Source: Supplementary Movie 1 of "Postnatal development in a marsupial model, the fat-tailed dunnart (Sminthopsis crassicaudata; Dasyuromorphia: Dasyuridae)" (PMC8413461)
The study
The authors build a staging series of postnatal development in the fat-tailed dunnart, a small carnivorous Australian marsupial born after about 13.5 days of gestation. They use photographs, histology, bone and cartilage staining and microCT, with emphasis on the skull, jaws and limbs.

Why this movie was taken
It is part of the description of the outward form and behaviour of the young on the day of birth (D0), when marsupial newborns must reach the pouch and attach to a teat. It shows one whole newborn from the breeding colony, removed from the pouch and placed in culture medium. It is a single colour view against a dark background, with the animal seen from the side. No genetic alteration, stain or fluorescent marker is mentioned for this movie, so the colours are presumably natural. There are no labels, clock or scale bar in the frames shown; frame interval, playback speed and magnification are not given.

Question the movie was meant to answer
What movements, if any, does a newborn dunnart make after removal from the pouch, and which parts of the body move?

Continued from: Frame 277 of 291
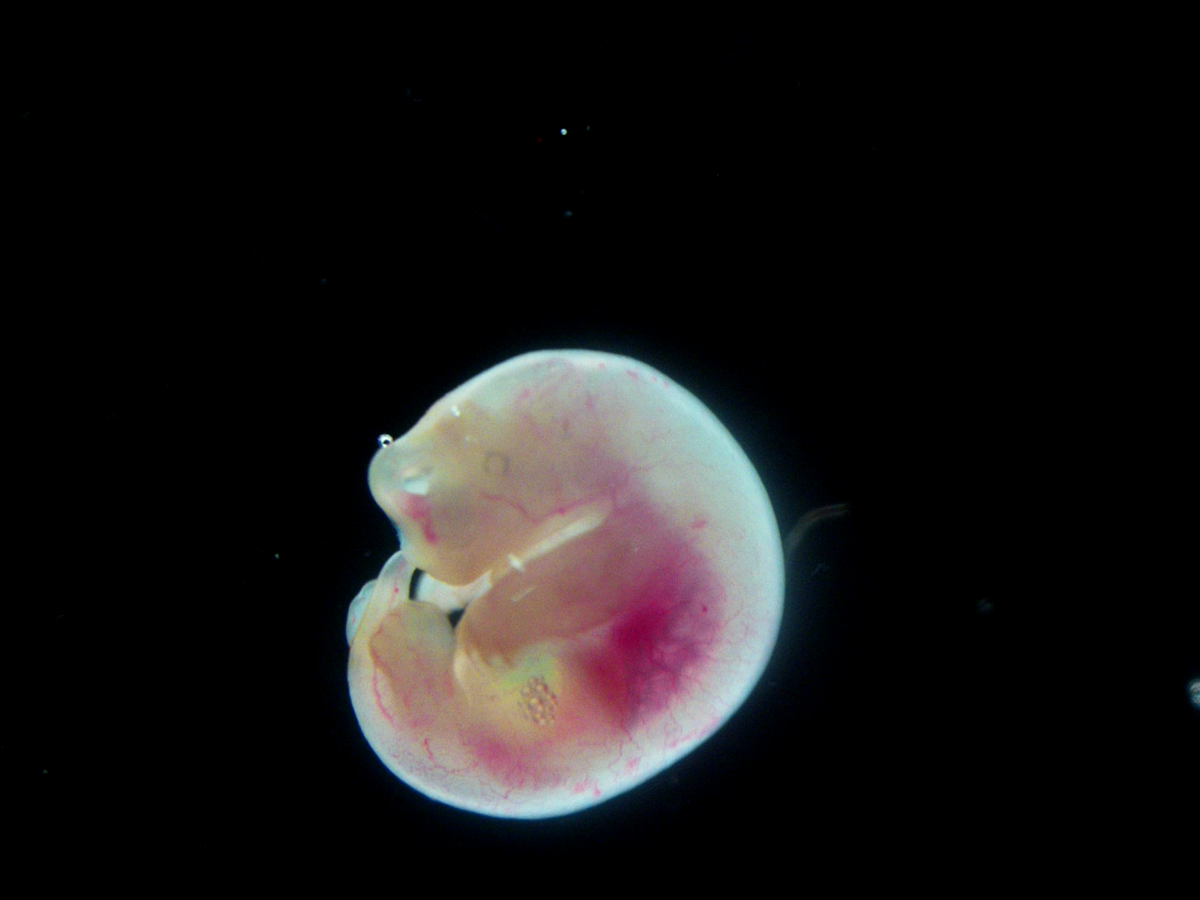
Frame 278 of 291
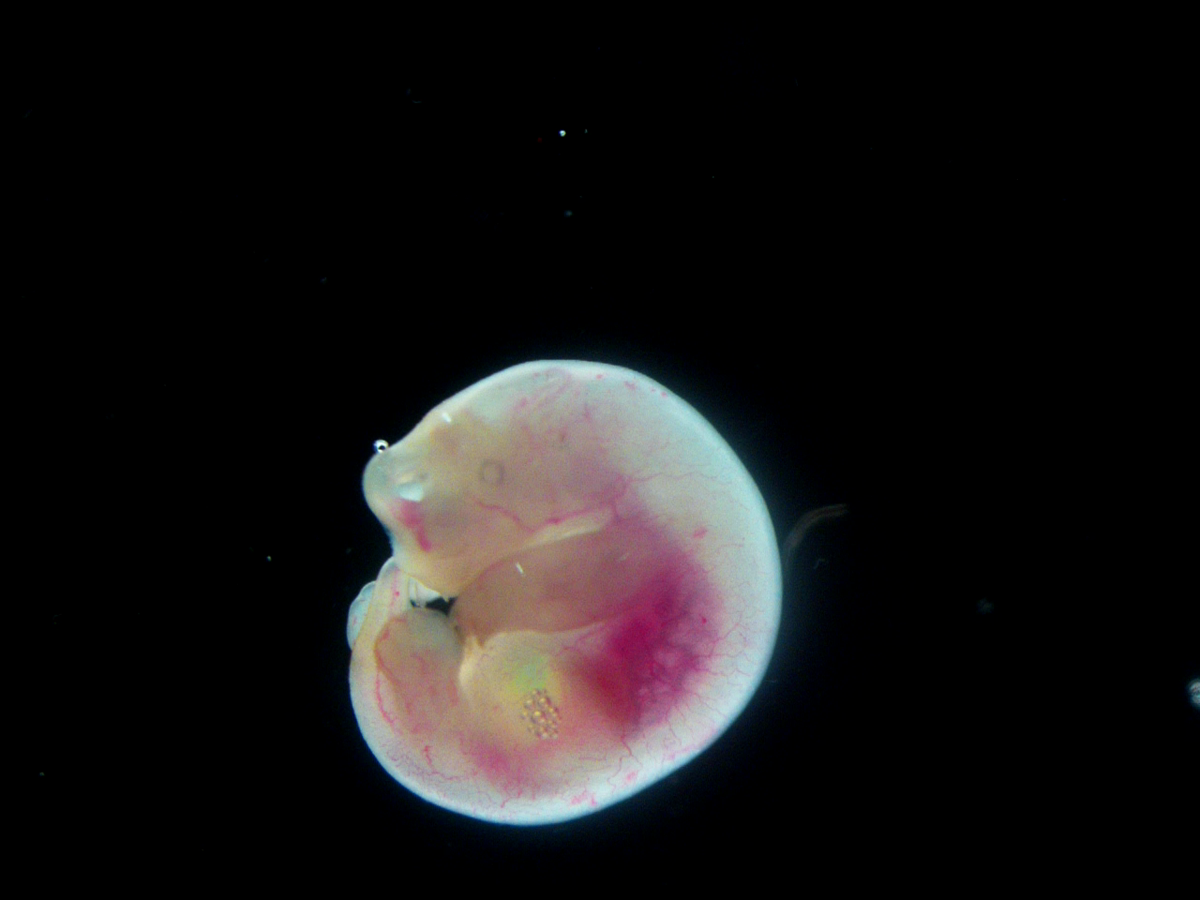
The newborn's head stops driving the second curl, and the whole flexed body now settles and rolls slightly, as at the end of the first. The snout sinks least, the eye, crown and vessel behind the neck somewhat more, and the gut bubbles most, while nearby specks barely move. This pattern fits neck flexors holding or fading as the trunk rocks, probably largely passively.

The near forelimb reverses course. Its claws leave the belly, the paw draws back toward the jaw, and the limb closes much of the cleft beneath the chin although the abdomen is sinking. Chin pressure would push the paw the other way, so shoulder or elbow muscles may be lifting it, but roll and elastic rebound could also contribute. Slender digits of the far forepaw reappear between jaw and hindlimb. One press and return is not alternating climbing, and no mouth opening is evident.

The heart's dark pool becomes longer and less compact, but trunk movement obscures its phase. Flank vessels look sharper with reduced blur, not necessarily fuller.

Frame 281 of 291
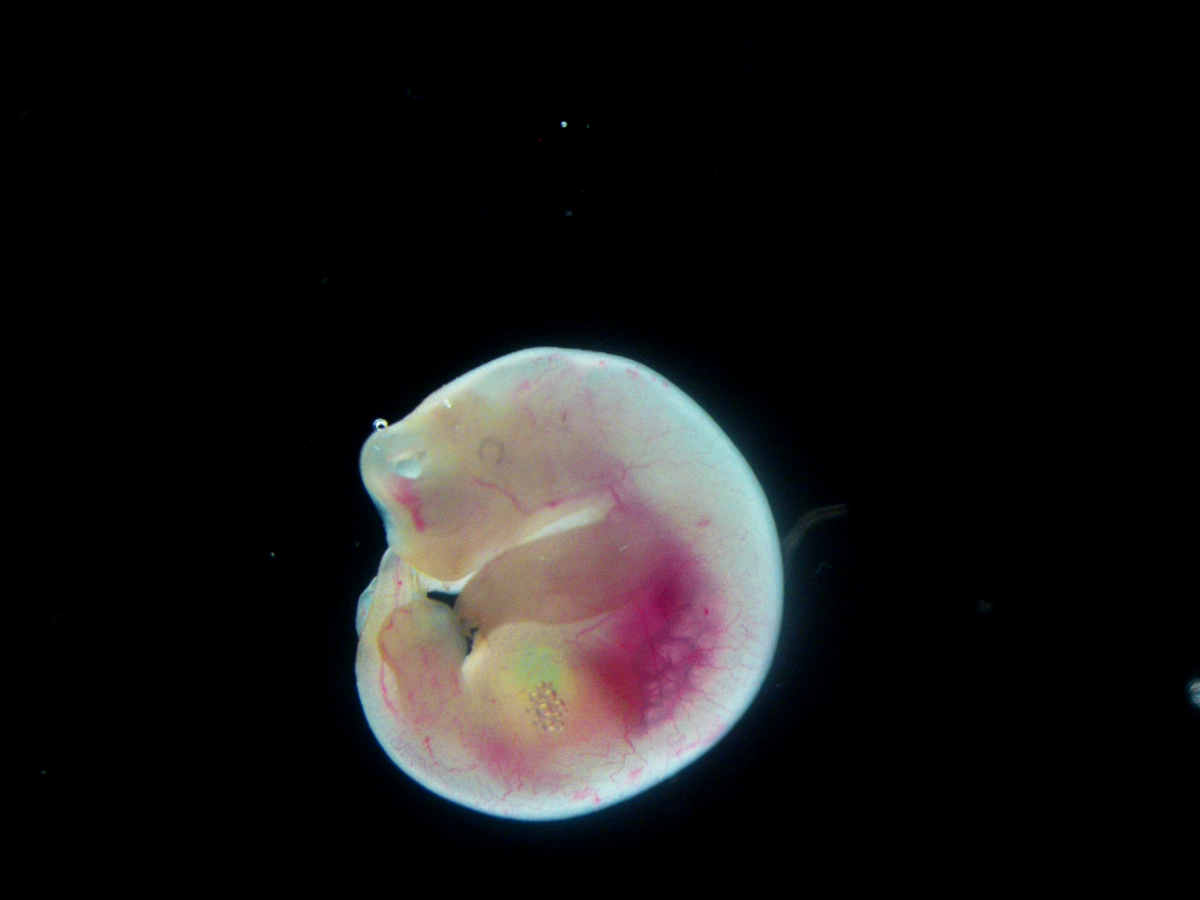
The newborn is releasing its second curl, again with the head end leading. Snout and eye region rise together, quickly through the first two steps and more slowly in the last; the crown rises nearly as far, the vessel behind the neck about half as far and the gut bubbles less still. The whole head is therefore lifting on the trunk, with a smaller uncurling or roll of the body behind it. The tail does not let go: it stays against the jaw and rises a little with it. The slowing lift fits flexors relaxing and soft tissue recoiling toward rest, though weak dorsal neck contraction could add to it.

As the chin lifts, the pale cleft above the forelimb reopens and a gap appears beside the near wrist and its claws. Similar unloading followed the first curl, so no separate limb stroke is needed to explain it. No mouth opening is evident.

The heart meanwhile changes phase: the elongated pool clears from the liver side and concentrates toward the shoulder, baring the browner liver wedge, probably as the ventricle empties and the atria fill.

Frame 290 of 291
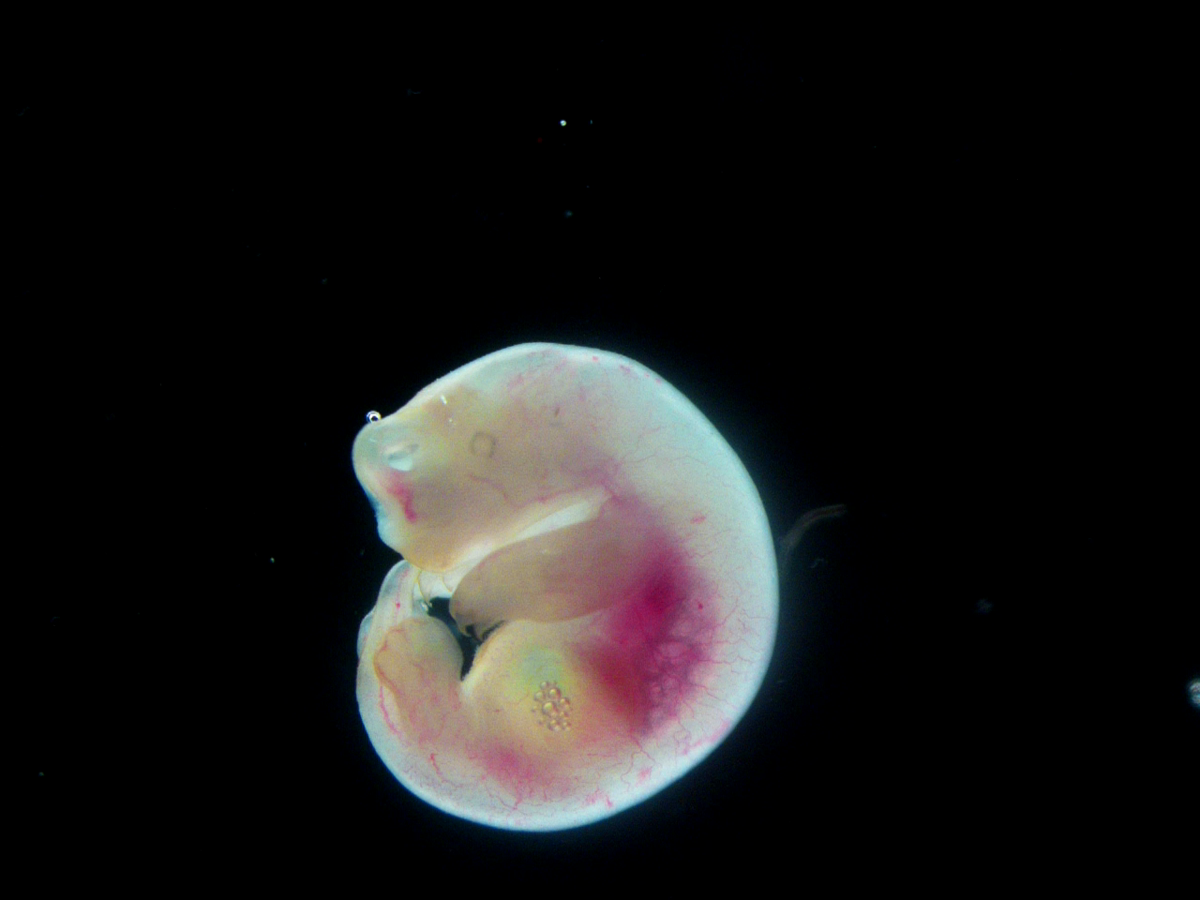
The newborn finishes unwinding its second curl in the same two stages as the first: the head slowly, then the hind end at once. Through most of the interval snout and eye region keep rising a little, while the trunk slides backward and the tail stays tucked against the jaw; the head then dips slightly. In the last step tail and hindlimb drop well clear of the head, by about a twentieth of the body's length, and the rest of the animal shifts slightly forward. The snout does not rise with this step, so it is a release of the hind end and not another neck extension. The result is close to the resting posture before the curl. Trunk flexors letting go, tissue recoil, or the tail slipping off the jaw could each explain it.

As the gap opens, claws of both forepaws stand free, probably uncovered by the trunk rather than moved by a separate limb stroke. No clear mouth opening is visible.

The heart's pool gathers compactly near the liver late in the interval. It is toward the shoulder one frame later, although emptying usually takes about six, so a few frames are probably missing and the release may have been slower than it looks.

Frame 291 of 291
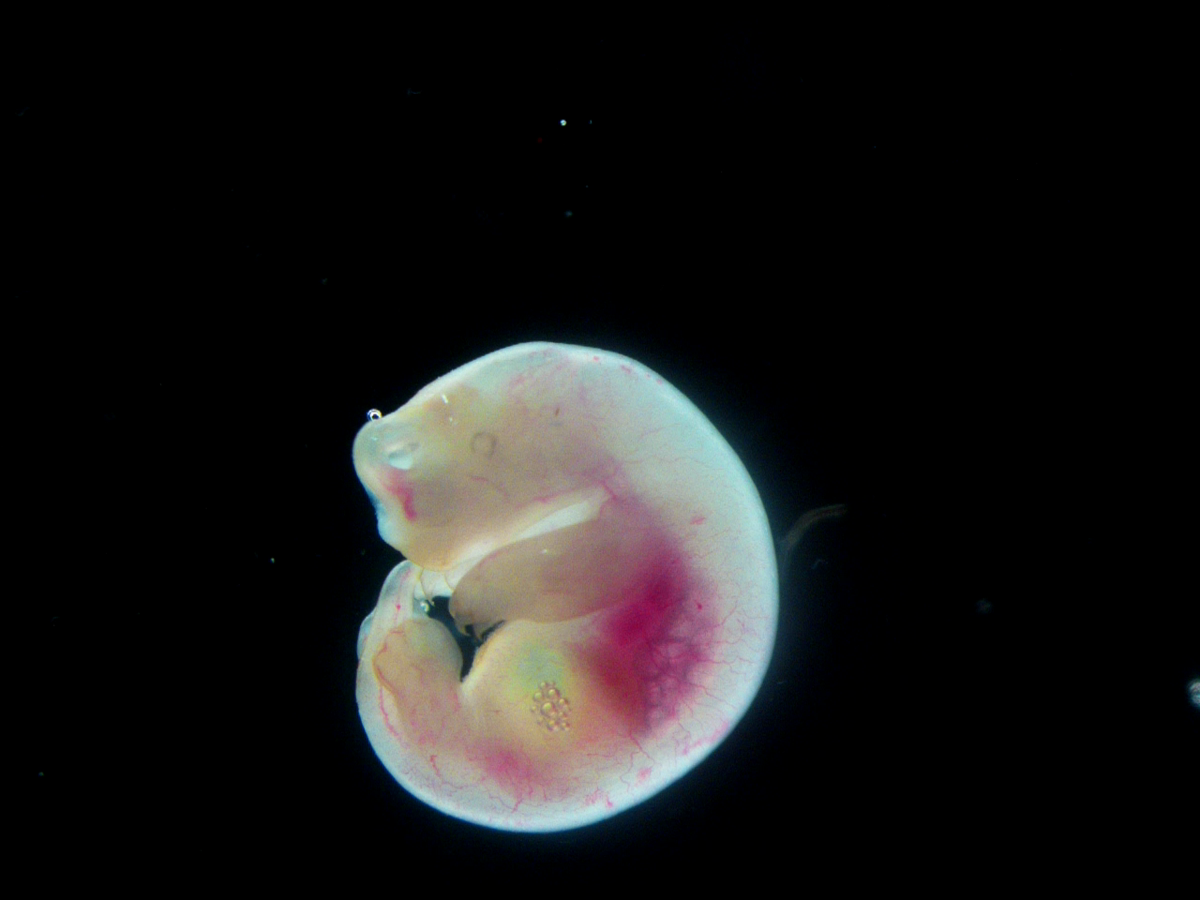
The newborn's body now holds the posture reached when the hind end dropped away, while the heart moves on in its cycle. Snout, eye and crown keep their height, the tail and hindlimb stay lower, and the claws of both forepaws remain free. The gut bubbles shift only minimally, probably residual settling. Because this posture closely matches the rest before the second curl, the animal has probably returned to rest and needs little muscle tone to stay there, though one step cannot exclude some held contraction.

Blood that was concentrated toward the shoulder now extends toward the liver, darkening the region beside the browner liver wedge, probably as the ventricle begins to refill. Because the trunk is nearly still, body movement is a poor explanation. No mouth opening, lung inflation or separate forelimb stroke is evident in this last step. Across the movie, the heartbeat continues through rest, while movement comes in brief neck and trunk bursts; independent forelimb action remains uncertain.

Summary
The newborn pairs a continuously working heart with brief bursts of neck and trunk muscle activity. Thin skin leaves the organs visible: a dark blood pool alternates between liver and shoulder sides about every 13 frames, probably ventricle and atria filling in turn, including through the long still period from about 209 to 271. Small movements begin almost at once and recur until about 166: the head lifts (near 5, 28, 55, 59, 87, 106, 138) or tucks (12, 22, 42, 70, 88, 118), and the trunk opens slightly (7, 55, 80, 125, 138, 165). Two larger curls follow, beginning near 194 and 272. In each the hind trunk swings forward first, the head flexes, and the tail rises to meet it. The head unwinds within a few frames; the tail stays against the jaw and drops away later (208 and 290), restoring the resting posture. Linked brainstem and spinal circuits probably drive these bursts, with soft-tissue recoil helping the return. The heart's phase breaks every 26–31 frames from 88 onward, so a few frames are probably missing there, and the abrupt steps at 88, 208 and 290 should not be read as speeds. Without a frame interval, neither heart rate nor movement speed can be given.

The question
The movie answers this partly. It clearly shows that a newborn removed from the pouch moves: the head pivots on the neck repeatedly, the trunk opens slightly, and twice the whole body curls so that head and hind end meet (194–199, 272–278). The heart beats throughout. The forelimbs shift during the curls, and the near paw's press and return (275–278) is the best evidence of its own muscle action, but chin pressure or body roll could contribute. The hindlimb and tail seem carried by the trunk; at this age they are reported as partly fused (PMC5589244). I saw no alternating climbing stroke, clear mouth opening or lung inflation, although alternating forelimb movements are described in newborn dunnarts (PMC5589244). One animal cannot show what is typical.

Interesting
First, the two curls run through the same sequence about 79 frames apart, and small bursts come before the first but hardly any between the two. A spinal or brainstem circuit could be firing spontaneously, but handling or settling could also prompt them; two curls make this tentative. Longer timed recordings of several newborns, with muscle recordings and gentle touch, would test it.

Second, the pale air sacs show no evident inflation cycle while the heart keeps beating. Newborn dunnarts are reported to rely almost entirely on the skin for gas exchange (PMC3548826), but submersion may also have suppressed breathing. I am fairly sure no large breaths appear, but unsure why. Comparing skin and lung gas exchange in air and medium would separate these.

Third, a cluster of round bodies persists in the abdomen (1, 291). They could be swallowed gas or milk fat; milk would indicate that the animal had already suckled, and a milk spot is reported in dunnarts of this age (PMC5589244). I am unsure which. MicroCT would identify gas, and lipid staining of gut contents would identify fat.

